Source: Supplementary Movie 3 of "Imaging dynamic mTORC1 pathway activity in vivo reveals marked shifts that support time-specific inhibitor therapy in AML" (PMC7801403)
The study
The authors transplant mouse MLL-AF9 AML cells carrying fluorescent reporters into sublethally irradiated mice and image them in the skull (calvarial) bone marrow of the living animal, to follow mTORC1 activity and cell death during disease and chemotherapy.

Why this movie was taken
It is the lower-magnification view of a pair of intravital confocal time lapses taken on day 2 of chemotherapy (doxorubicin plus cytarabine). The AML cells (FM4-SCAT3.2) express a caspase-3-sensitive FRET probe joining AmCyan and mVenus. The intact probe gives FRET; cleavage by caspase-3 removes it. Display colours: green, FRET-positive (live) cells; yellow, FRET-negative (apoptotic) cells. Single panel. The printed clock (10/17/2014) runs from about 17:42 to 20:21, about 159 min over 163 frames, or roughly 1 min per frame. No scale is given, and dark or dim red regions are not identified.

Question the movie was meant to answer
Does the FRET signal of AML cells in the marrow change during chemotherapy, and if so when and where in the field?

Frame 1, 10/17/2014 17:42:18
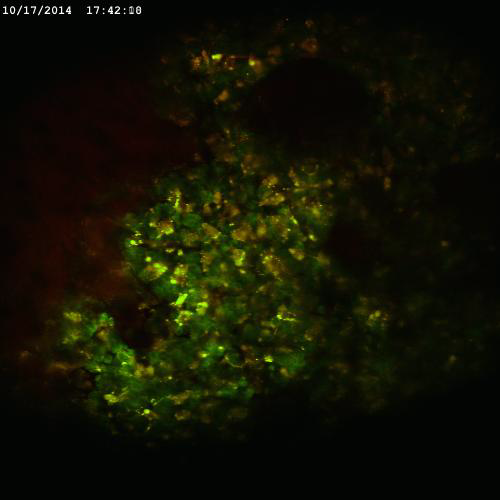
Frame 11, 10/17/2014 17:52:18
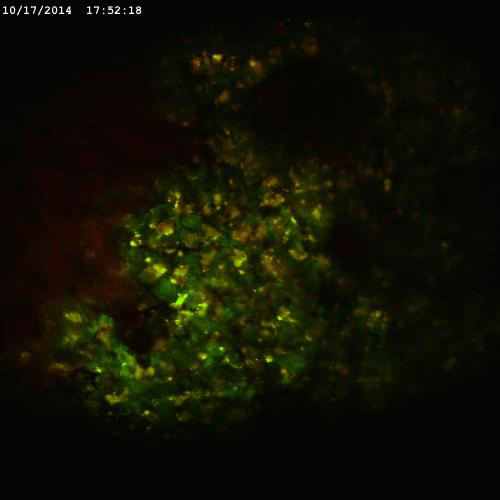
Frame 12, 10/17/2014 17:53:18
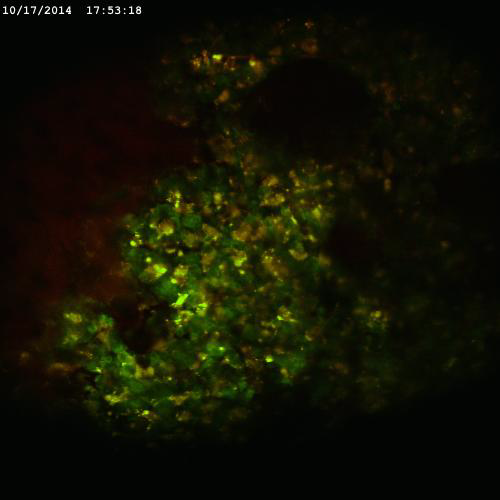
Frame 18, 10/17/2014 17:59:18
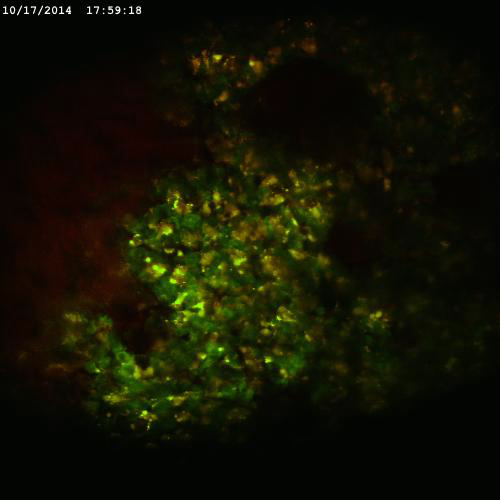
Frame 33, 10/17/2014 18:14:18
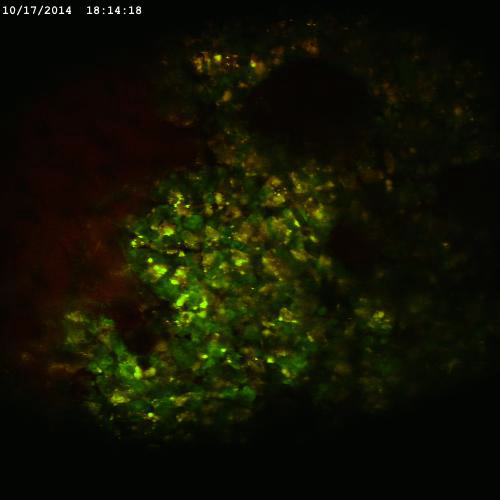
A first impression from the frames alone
Single clumps contain sharply different probe states side by side, from mixed to strongly FRET-negative. Seen: several clumps hold a strongly FRET-negative core or half next to very bright mixed patches, and keep this mosaic for long periods. Known: the cut probe should be mixed through a living cytoplasm, and mVenus loses brightness in acid compartments, so lysosomal uptake could lower FRET without caspase-3. Inference: the mosaic points to compartments such as phagosomes of different age, or to autofluorescent lysosomal pigment, rather than to single apoptotic cells. If so, FRET-negative area would overestimate the number of dying blasts.

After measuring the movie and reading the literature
Few bright clumps have lasting two-colour patches
In the marrow of one chemotherapy-treated leukemic mouse, 3 of 25 bright clumps adjoin an orange (low-FRET) patch for most of the film, but the tissue around them is just as mixed in colour, so this does not show that a clump holds different compartments.

The decisive tests, a z-stack with a macrophage marker, cleaved caspase-3 and leukemia-free treated marrow in the same channels, cannot be run on these files. What follows is one field of one mouse.

The first reader saw single clumps with sharply different probe states side by side. Lasting examples exist, in a minority: of 25 bright clumps, 8 ever adjoin an orange patch, 3 do so in at least 10 of 13 time blocks and 2 throughout. The clearest is a yellow body with a dimmer orange cap at x163,y229, still recognisable after about 144 minutes (r=0.64). Noise and channel offset do not explain it. The orange part is an edge patch, not a strongly FRET-negative core.

It does not set clumps apart. Colour varies no more within clumps than in tissue around them, at three scales, and strongly FRET-negative pixels are rarer in clumps than outside, 1.3% against 8.6%, under every background treatment tried. Shuffled clump outlines gave 0 of 25 unusual clumps. That test has a limit: artificial caps showed it finds strong mosaic (24 of 25 at a hue step of 0.20) but mostly misses a step like the one seen (6 of 25 at 0.12). Moderate mosaic in a few clumps therefore remains possible.

My preferred reading, at about even odds, is overlap of neighbouring objects. In one of the three lasting cases the patch lies over 20 pixels from the core; in the clearest case the core gains green while the cap stays dim. The cell the paper marks as apoptotic also passes through a half-orange state as orange appears at its edge, though that single event may be true conversion. Against me, two clumps hold their layout for over two hours, and a phagocyte's compartments could also change separately. Dying cells in culture have wider colour spread as well, so mosaic alone does not exclude apoptosis.

What the clumps are is open. They are granular, bright in both channels, and similar yellow clumps are visible in the one untreated field of Supplementary Fig. 5e. Macrophage uptake of dying AML cells is established (PMC8884913), as is acid loss of YFP-acceptor FRET (PMC8199620). Neither was tested here. Red haze also pushes dim pixels toward FRET-negative.

The paper shows such clumps without describing them; Movie 2 is a crop of this recording. The caution that FRET-negative area need not equal dying blasts is fair; the mosaic is weak evidence for it.

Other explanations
1. Phagocytes with cargo of different age or acidity, as cause of the persistent patches: about 25%. For: granular texture, persistence, c34 and c57 stable layout; YFP-acceptor FRET falls in acid. Against: strongly FRET-negative pixels are rarer in clumps than outside; only 3 of 25 lasting; no marker.
2. Autofluorescent pigment with probe: about 15%. For: high in both channels; yellow clumps in untreated field; red haze outside marrow, R about 23 and G about 7. Against: two display channels, no leukemia-free control, so untested.
3. Single apoptotic blasts: about 10%. For: authors' label; dying red cells in Movie 1 have wider hue spread (0.114, n=131 segments) than green ones (0.056, n=1098), and intermediate-hue segments are widest (0.223, n=68, may span touching cells). So a mosaic alone does not exclude an apoptotic cell. Against: cultured dying cells bleb and fragment in the frames seen, while c34 lasts over 2 h.
4. Technical: misregistration and random noise excluded. Red haze is not excluded for DIM pixels: taking a constant 10 off red cuts the share above 0.56 outside clumps from 10.4% to 3.9%. Codec chroma blocks are visible in dim areas.

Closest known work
Nearest opened: PMC8884913: marrow macrophages clear dead and dying AML cells by LC3-associated phagocytosis. Same: AML debris in marrow macrophages. Differs: flow cytometry and ex vivo microscopy, no caspase FRET, no intravital mosaic. Left as new if true: only that such uptake might distort this probe's readout, which is untested.
PMC8199620 (opened): acid lowers YFP-acceptor FRET; designed pH sensors, not this probe.
PMC9619110 (opened, a check, mainly abstract and introduction): autofluorescence marks phagocytic skin macrophages; other tissue.
PMC6446728 (opened by passages): intravital MLL-AF9 AML with chemotherapy; no such clumps in the passages returned.
PMC7801403 (source, opened by passages).
Abstract only, not opened: PMC10624656 (lipofuscin-like autofluorescence in microglial lysosomes), PMC7681101 (intravital caspase-3 FRET), PMC4883394 (diffusing FRET sensors lose local signal).

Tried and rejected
Rejected: channel misregistration; random noise; Movie 2 as a replicate; clumps as preferred site of strongly FRET-negative pixels; clumps more mosaic than matched tissue, the last with the power limit of a check. No fieldwide conversion: hue>0.5 share 0.29 at start and end. Movie 1 brightness-hue trend not used because up to 62% of bright pixels are clipped. Measurements against my overlap reading: c34 in 13/13 blocks and c57 in 9/13, hue persistence 0.64-0.65, c34 and c57 ranking first and second in the shuffle test, low test power.

